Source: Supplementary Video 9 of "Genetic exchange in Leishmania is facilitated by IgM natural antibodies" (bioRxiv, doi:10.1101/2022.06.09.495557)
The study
The authors ask whether components of vertebrate host blood, in particular IgM antibodies, affect how Leishmania parasites behave and whether they exchange genetic material, in culture and inside the sand fly vector.

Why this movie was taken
It is one of the sand fly recordings made alongside the culture experiments. A midgut of a Leishmania-infected sand fly (Lutzomyia longipalpis; the study's fly infections use L. major) was dissected about 30 min after the fly took a second, uninfected blood meal containing IgM (500 µg/mL). In the paper's protocol this meal is washed rabbit red blood cells in fetal bovine serum plus bovine IgM, given six days after infection. Intact red blood cells are visible, together with parasites. Single panel, transmitted light with a phase-contrast appearance, no fluorescent marker; the methods say midgut videos were taken with a phone camera on a microscope eyepiece. It is the second event filmed at this time point. No clock is printed and the real frame interval is not stated. Scale bar 50 µm.

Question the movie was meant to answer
How do the parasites in the midgut contents move and arrange themselves, relative to each other and to the blood cells, shortly after a blood meal containing IgM?

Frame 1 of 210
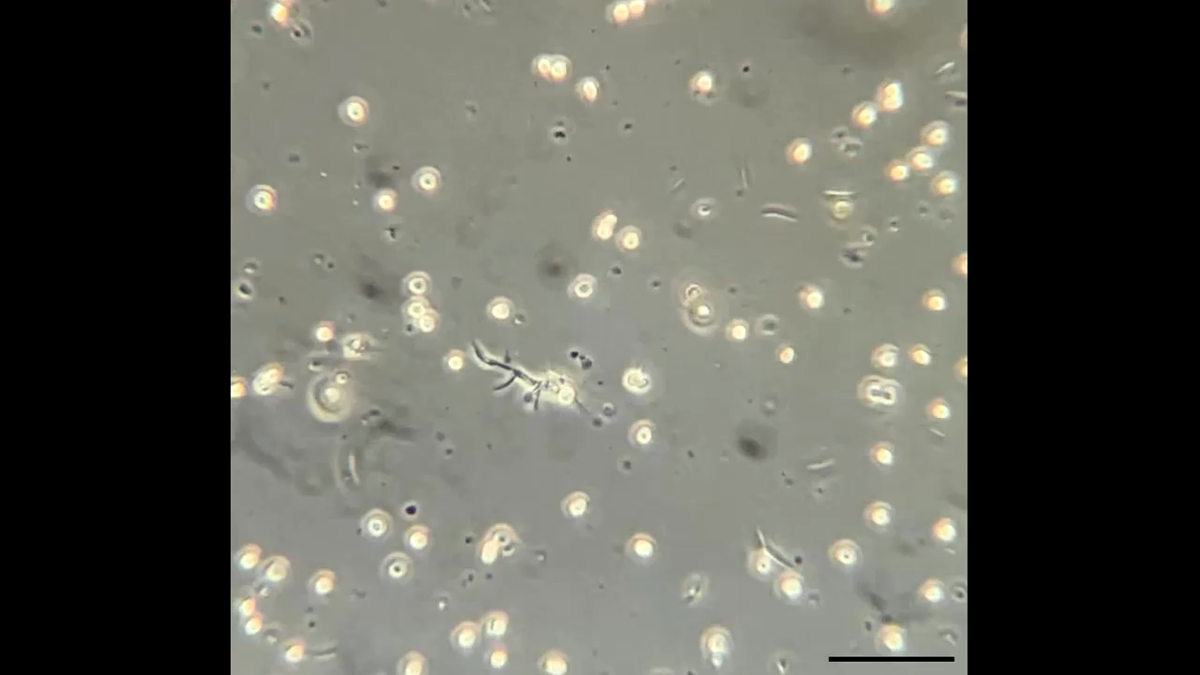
The midgut contents of an infected sand fly hold two mixed populations: *Leishmania* promastigotes and red cells from a fresh blood meal. Promastigotes are slender cells that normally swim flagellum first, because the anterior flagellum beats from tip to base and pulls the body behind it. Six days into infection, a fly usually carries several elongated, motile stages, which cannot be told apart here. The second meal has just exposed them to IgM, a multivalent antibody, usually pentameric. If it recognises parasite surface glycoconjugates, it could bridge neighbouring cells and turn free swimmers into a group; the movie tests whether their movement and arrangement fit that.

At about 30 minutes after feeding, the red cells are still round, refractile and mostly dispersed, so lysis is far from complete and there is no general red cell agglutination. Several slender cells, probably promastigotes, lie singly among them. Near the centre, however, several slender bodies form a branched assembly roughly 45 µm long, abutting bright rounded cells at one end, and a smaller pair meets in a V beside two red cells. IgM bridging is one explanation; spontaneous clustering or entrapment in gut material is another. One frame cannot show whether the members are motile or firmly attached.

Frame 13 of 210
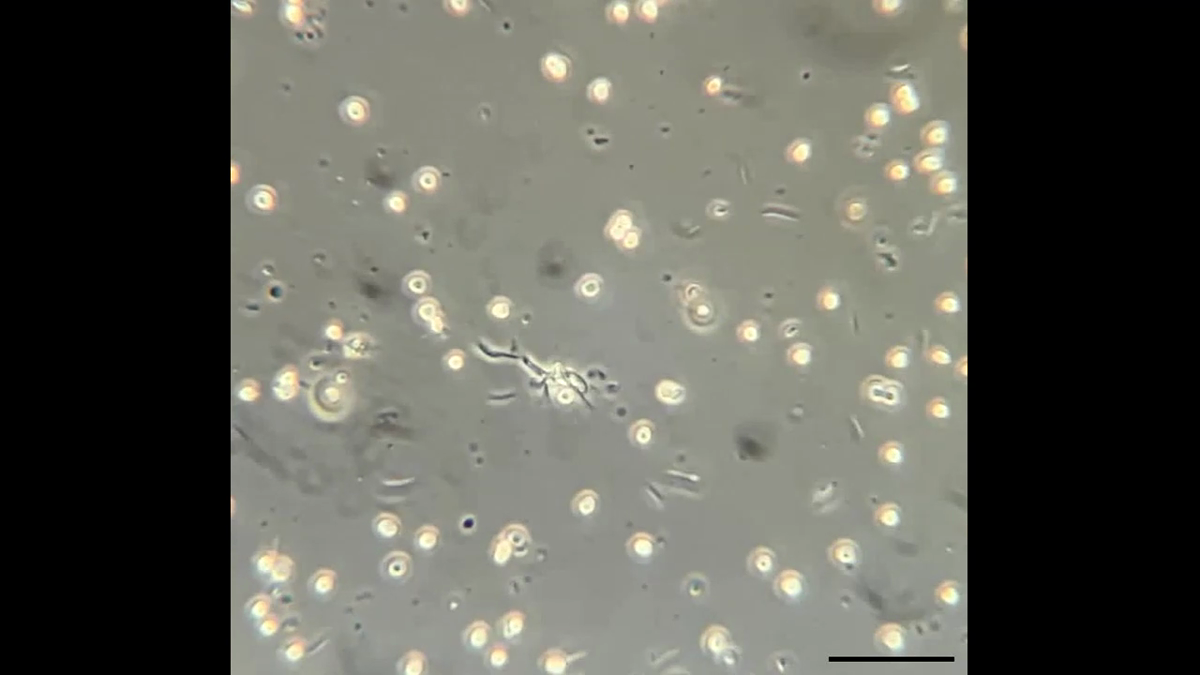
The central assembly releases one of its members: the side branch on the lower edge of the long arm comes off its junction partway through the interval and drifts a few micrometres away as a single slender cell. This parasite was therefore held at one end by a weak contact. Other promastigotes swim freely through the midgut contents, so any IgM effect has not immobilised the whole population. The slender pair that met in a V beside two red cells comes apart, and another slender cell pivots off a red cell and swims away, so those contacts were passing encounters. A few slender cells stay in place and may be stuck or inactive.

The rest of the assembly stays together: its long arm and cell-rich end hold their positions while many red cells creep past in one direction, presumably carried by fluid, so it is probably anchored or settled. Its members still change posture, and a curved body now arches from the cell-rich end. Flagellar beating by tethered, living parasites would explain this. Cohesion fits IgM bridging, but does not exclude sticky gut material.

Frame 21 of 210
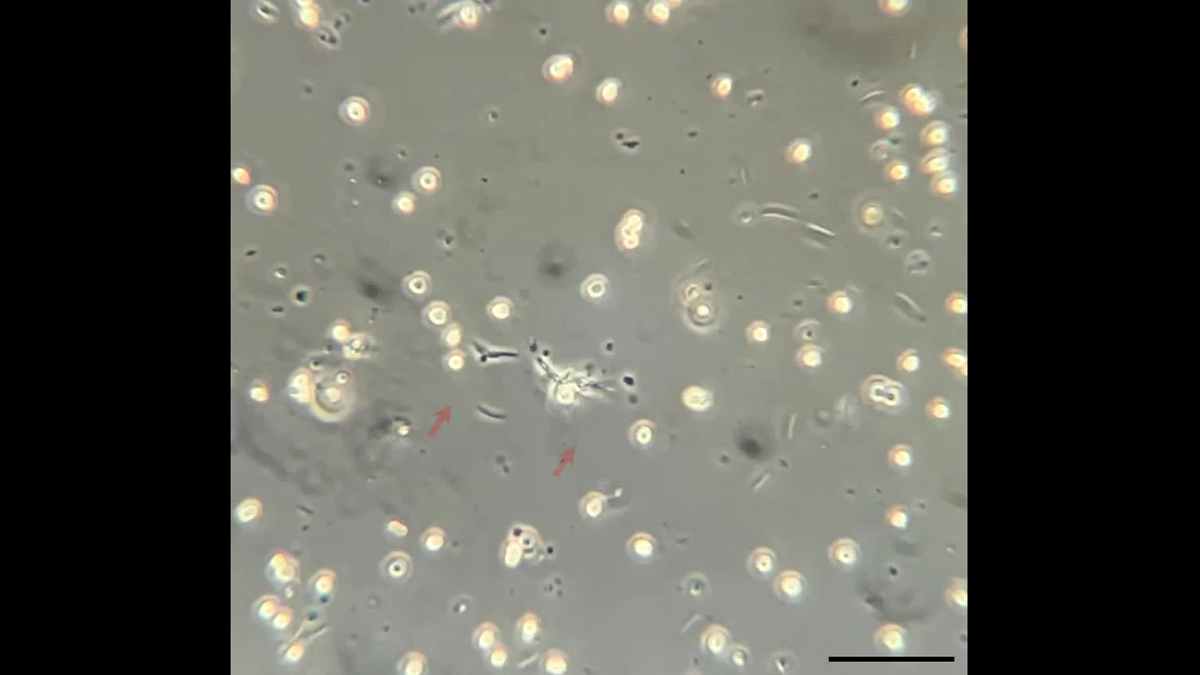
The assembly splits: its outer arm separates from the cell-rich core, so the bonds holding this group together are not permanent. The arm is still continuous for most of the interval, then a gap of several micrometres opens abruptly. Arrows added by the authors mark the two pieces. The outer piece stays near its old position as a forked group of at least two slender bodies, while the remaining inner segment draws in toward the core.

The arm was therefore a chain of separable units, probably promastigotes joined at a few weak contacts, rather than one rigid filament. Flagellar pulling by its members probably broke one junction, although fluid drag could have helped. IgM bridges at few sites could yield in this way, but so could sticky gut material, so the break does not identify the glue.

The separate slender cell beside the arm turns without joining either piece. Elsewhere parasites keep swimming, and one reaches a red cell below the core.

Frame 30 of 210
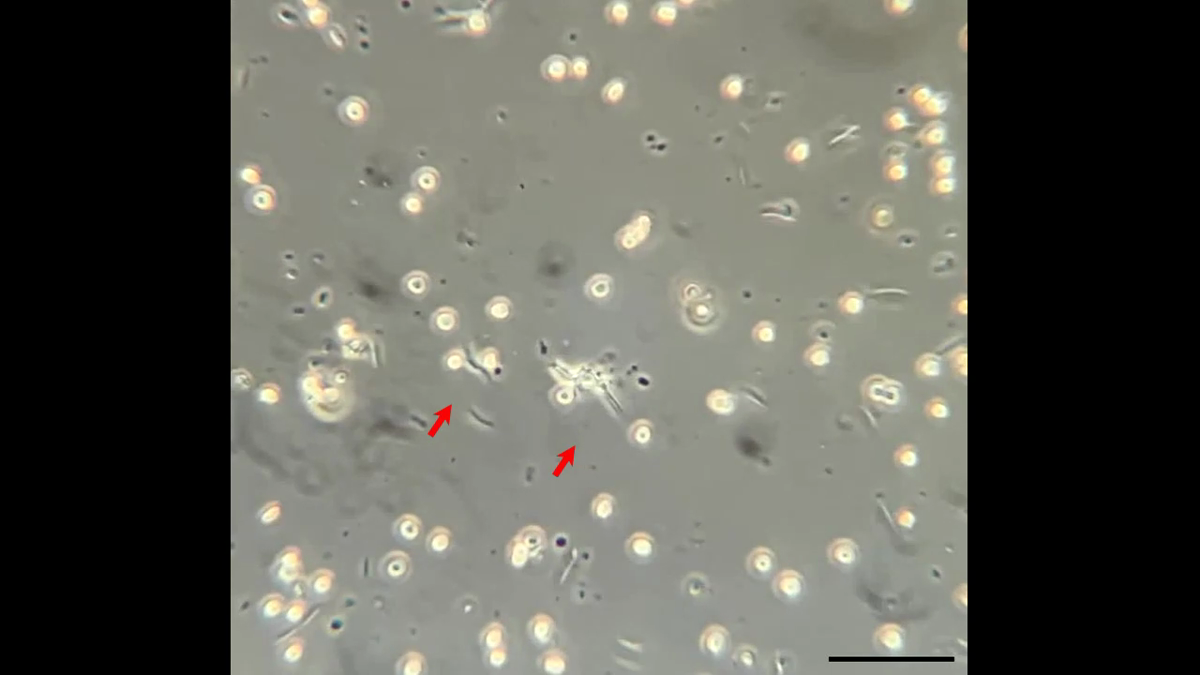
The two pieces draw further apart and behave as independent units. The gap between them grows from about 7 µm to more than 20 µm. The outer group is clearly mobile: it swings against a neighbouring pair of red cells, and the upper red cell then shifts some 15 µm to the far side of the group, much farther than nearby red cells drift. Flagellar thrust from living members probably pushed or towed it. Contact at frame 30 could mean adhesion, but collision or wedging explains it as well.

The inner piece pulls into a compact tangle, with slender bodies now pointing outward on the side away from the break. Its members are still rearranging while held together, probably by beating against shared contacts. The pieces do not rejoin.

A second branched group of slender bodies, lying against a red cell, comes into view at the upper edge of the field, so the central assembly is not the only cluster. The parasite that had reached a red cell below the core leaves it, and the cell released from the arm does not rejoin. Cohesion remains selective, though its cause is unresolved.

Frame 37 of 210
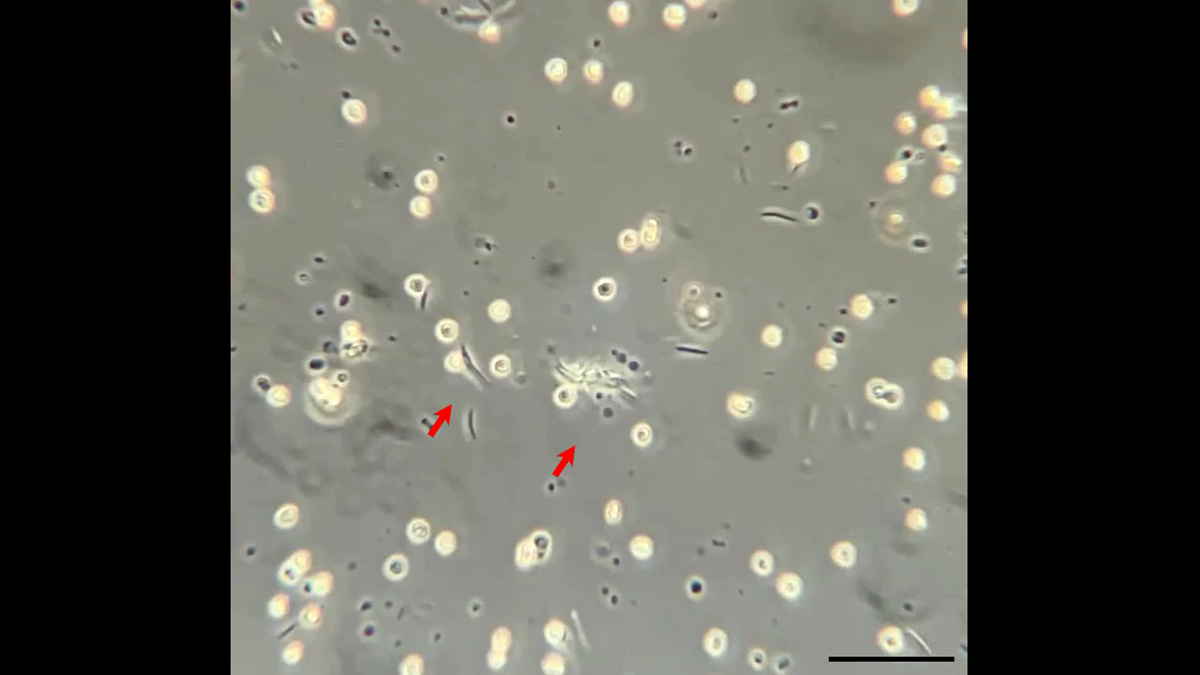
The outer group lets go of the red cell it had displaced, so that contact was probably a collision or brief wedging rather than a stable bond. The red cell ends about 5 µm away, while the slender bodies stay aligned with each other and still touch the second red cell. Cohesion between parasites has so far outlasted this parasite–red cell contact, although the remaining contact could be simple crowding.

The core remains one unit and does not rejoin the outer group. Its mass now resolves into many slender bodies, several side by side, which supports a cluster of promastigotes rather than a lump of gut debris. A shift in focus sharpens this view, so how far they have realigned is uncertain.

The separate cell beside the outer group turns without joining it. Another slender swimmer leaves the granular material beyond the outer group and appears to reach a red cell, so free motility persists beside the clusters.

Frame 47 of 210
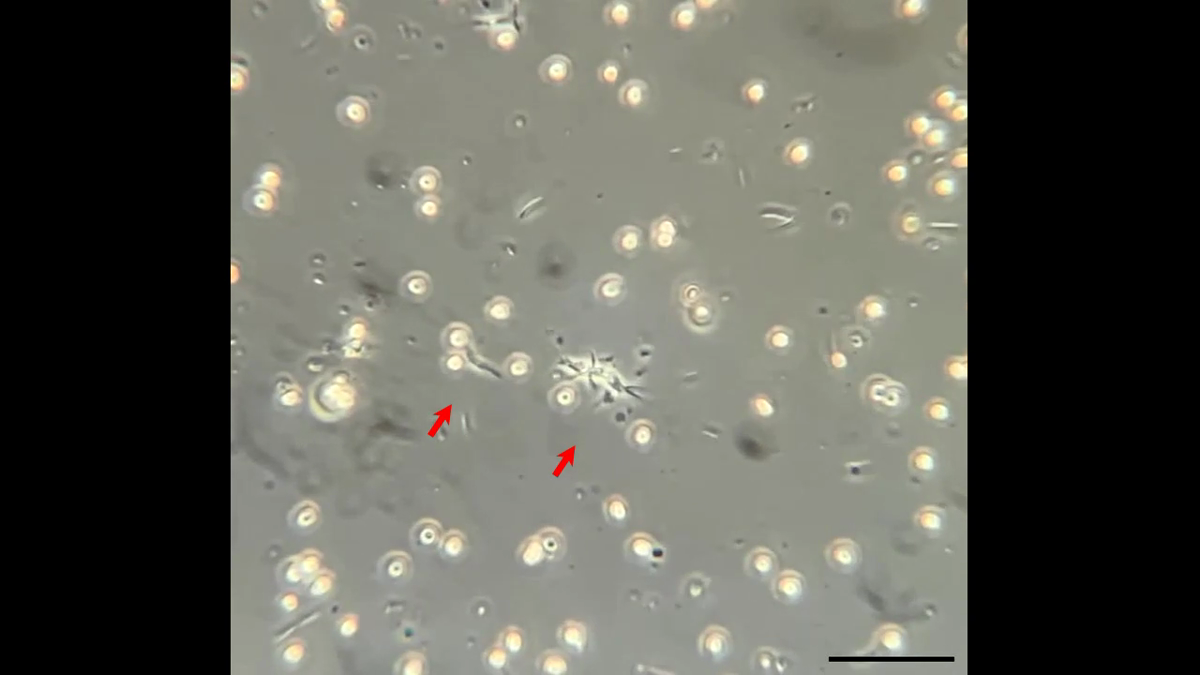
The outer group stays tethered at one end while its free end swings, consistent with living parasites beating against a fixed contact. Its slender bodies swing down toward the separate cell, then back outward until they nearly meet the red cell they released earlier. The base keeps touching the second red cell through both swings. That weakens the earlier idea of simple crowding and favours adhesion or lasting entanglement, though not specifically IgM.

The core remains compact and does not rejoin the outer group. Slender tips now project in several directions, suggesting promastigotes held around shared contacts with their ends free, although a focus shift exaggerates the change. A slender cell from the far side moves up to the core's edge, but whether it joins is unclear.

The swimmer that had reached a red cell leaves it and travels about 50 µm, so that contact was transient. The separate cell beside the outer group still does not join. Persistent attachment and free swimming therefore continue side by side.

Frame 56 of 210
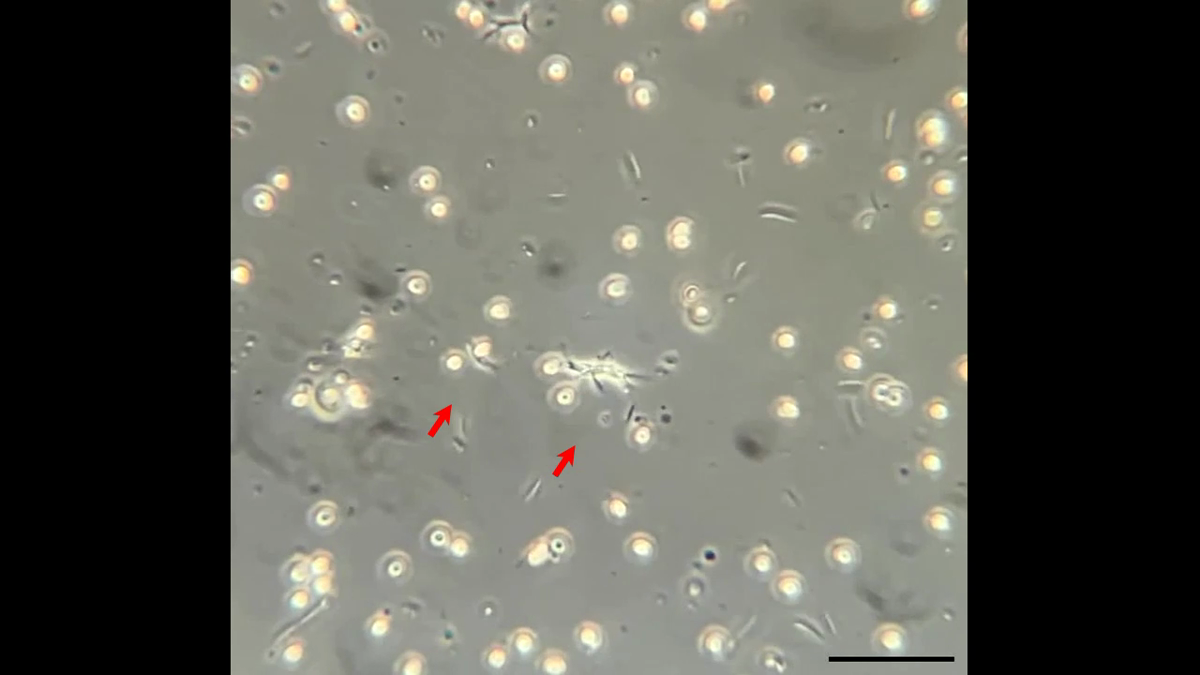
The core loses at least one member. At its far end, two tips fork and fold back into a loop, then a short slender body drops away and ends about 10 µm off, close to the red cell below. A second slender body slips out from beneath the core's lower edge early in the interval and swims roughly 40 µm away; it was either a loosely held member or a swimmer crossing under the core. Attachment there can be undone without the cluster dispersing, as weak multivalent bridges or sticky material would allow.

The outer group changes its hold on the red cells. The red cell above its base swings about 11 µm around the second red cell and away from it, and the slender bodies go with it, then fold into a compact curl against it. Flagellar pulling may have moved it, though many red cells drift the same way. The group's contact with the second red cell appears to open, which weakens my last inference of durable adhesion there.

The red cell released earlier drifts about 13 µm to the core's edge, where contact need not mean binding. The separate cell still does not join, and the branched group at the field edge shifts with its red cell.

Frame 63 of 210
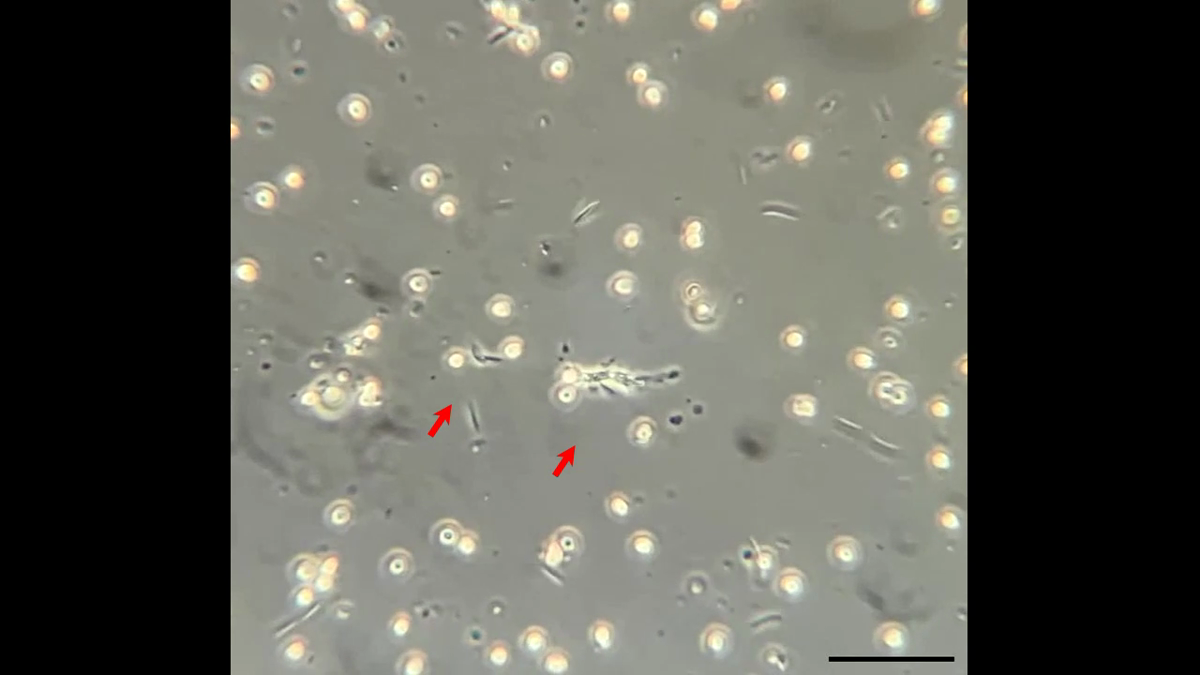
The outer group unfolds from its curl and works as a flexible link beside the two red cells. The red cell it curled against moves about 11 µm further away, along the general drift but faster than most suspended red cells, which cover about 3 to 7 µm. The second red cell and several neighbours do not move, but they look settled and so do not report the flow. A push or tow by beating parasites is possible, but a faster layer of fluid would do the same. One end of the slender bodies stays against the moving red cell; the other lies close to the second, but whether it is attached there is unclear.

The core lengthens slightly on the side away from the break, where slender bodies align into a thin arm. The arm looks longer because a compact dark body comes into line with its tip; whether that body is a rounded parasite or gut debris is not clear. The red cell that drifted to the core now sits tightly against it, by adhesion or wedging.

A free swimmer travels about 35 µm to a red cell pair and slides around its edge. The separate cell beside the outer group pivots but still does not join.

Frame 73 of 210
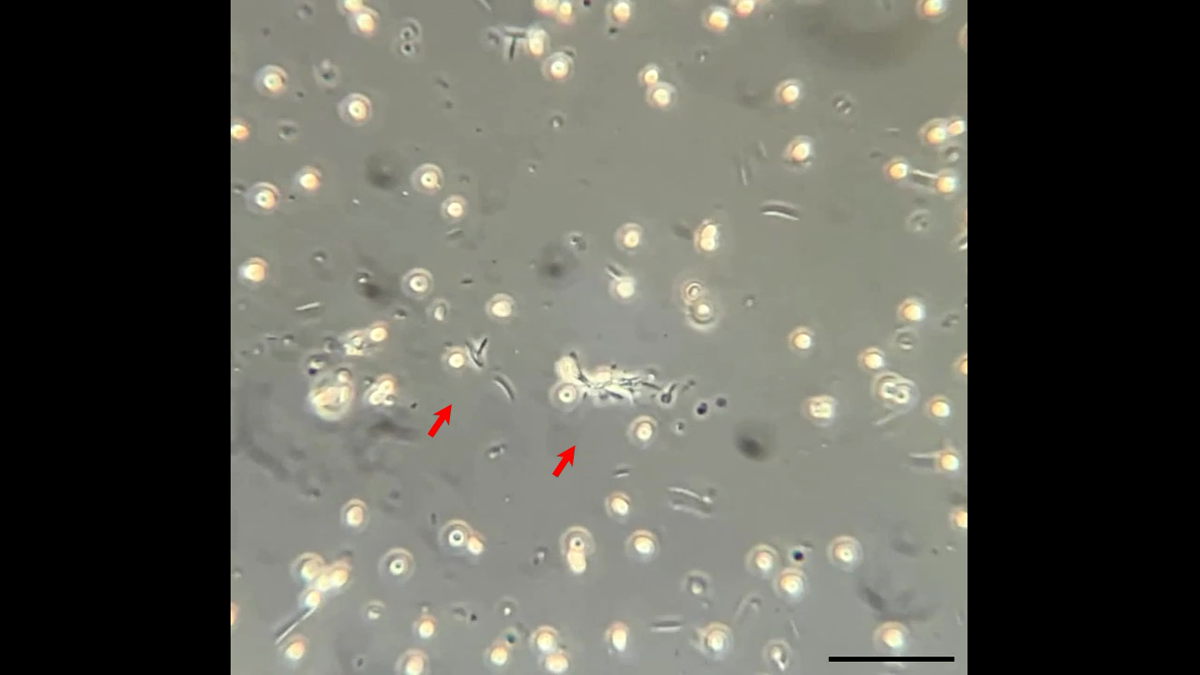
The outer group loses the red cell it seemed to be pushing, yet keeps its place beside the second one. That red cell drifts free by mid-interval, then continues about 20 µm in all to the core. Its onward travel without visible contact weakens a push-or-tow explanation. Local flow, perhaps stirred by beating parasites, is likelier, although an unresolved flagellum could be involved. Meanwhile the slender bodies swing from a straight link into a V, with their base still near the second red cell, which restores some support for lasting attachment there.

The core's aligned arm loosens into splayed bodies, so that elongation was a temporary arrangement of living members rather than stable growth. A free swimmer turns in toward the core's far end, reaches the compact dark body just beyond it and curls against it in the last frames, so close contact with the cluster is beginning there. The arriving red cell shows close contact, not proven binding.

The separate cell travels roughly 18 µm and stops just short of the outer group. The swimmer at the red cell pair leaves, while another swims about 25 µm to a different red cell, so encounters remain mostly transient.

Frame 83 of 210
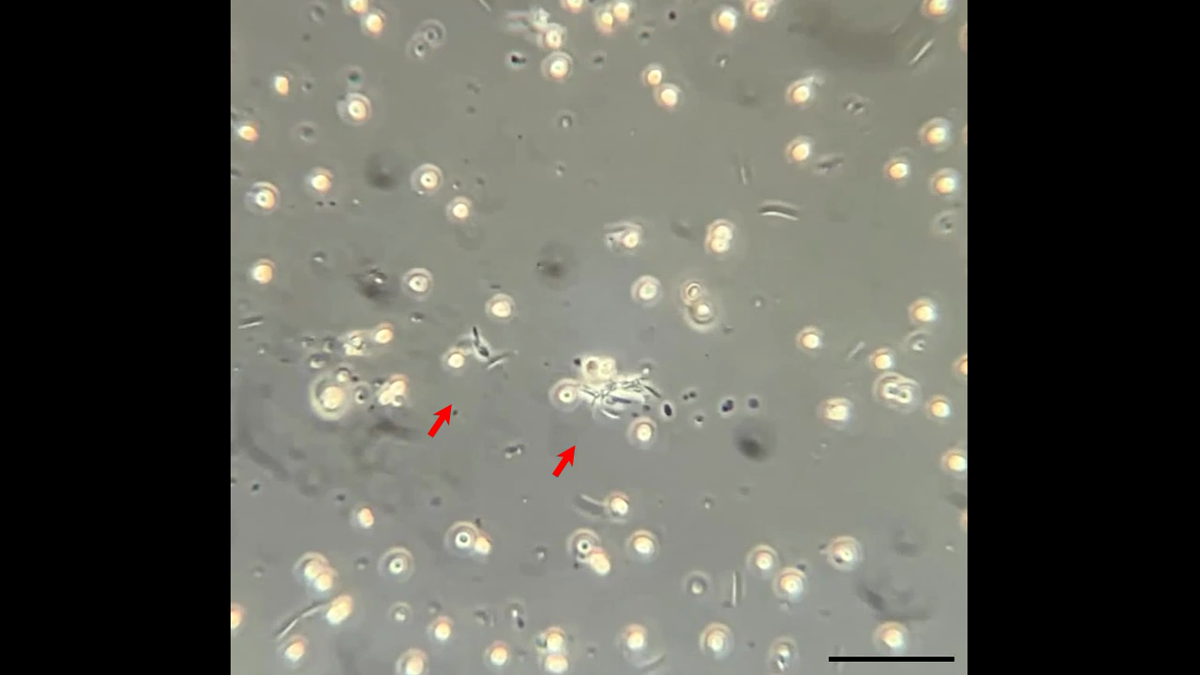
The core may gain a member at its far end. The swimmer that had curled against the compact dark body rolls end-on there, then a slender body lies stretched between that dark body and the core, and afterwards it can no longer be told from the core's own arms. Recruitment is likely enough to note but not proven, because the cells overlap. The core then draws its extended side into a denser fan, so cohesion survives rearrangement. A red cell slides about 10 µm along its edge, arguing against fixed binding.

The outer group makes repeated contact with the slender cell that the arm released at the start. The cell turns and approaches, and its end meets the group's to form an L. The contact then opens and closes again, and they still lie together at frame 83. Beating probably brings the ends together. A weak or elastic link is possible, but lasting capture is not shown. A gap of about 4 µm sometimes appears between the group and its red cell, so my renewed case for direct attachment there is weaker.

One swimmer leaves a red cell and visits another, and a second travels about 25 µm to a red cell and rounds it. Most parasite–red cell contacts remain brief.

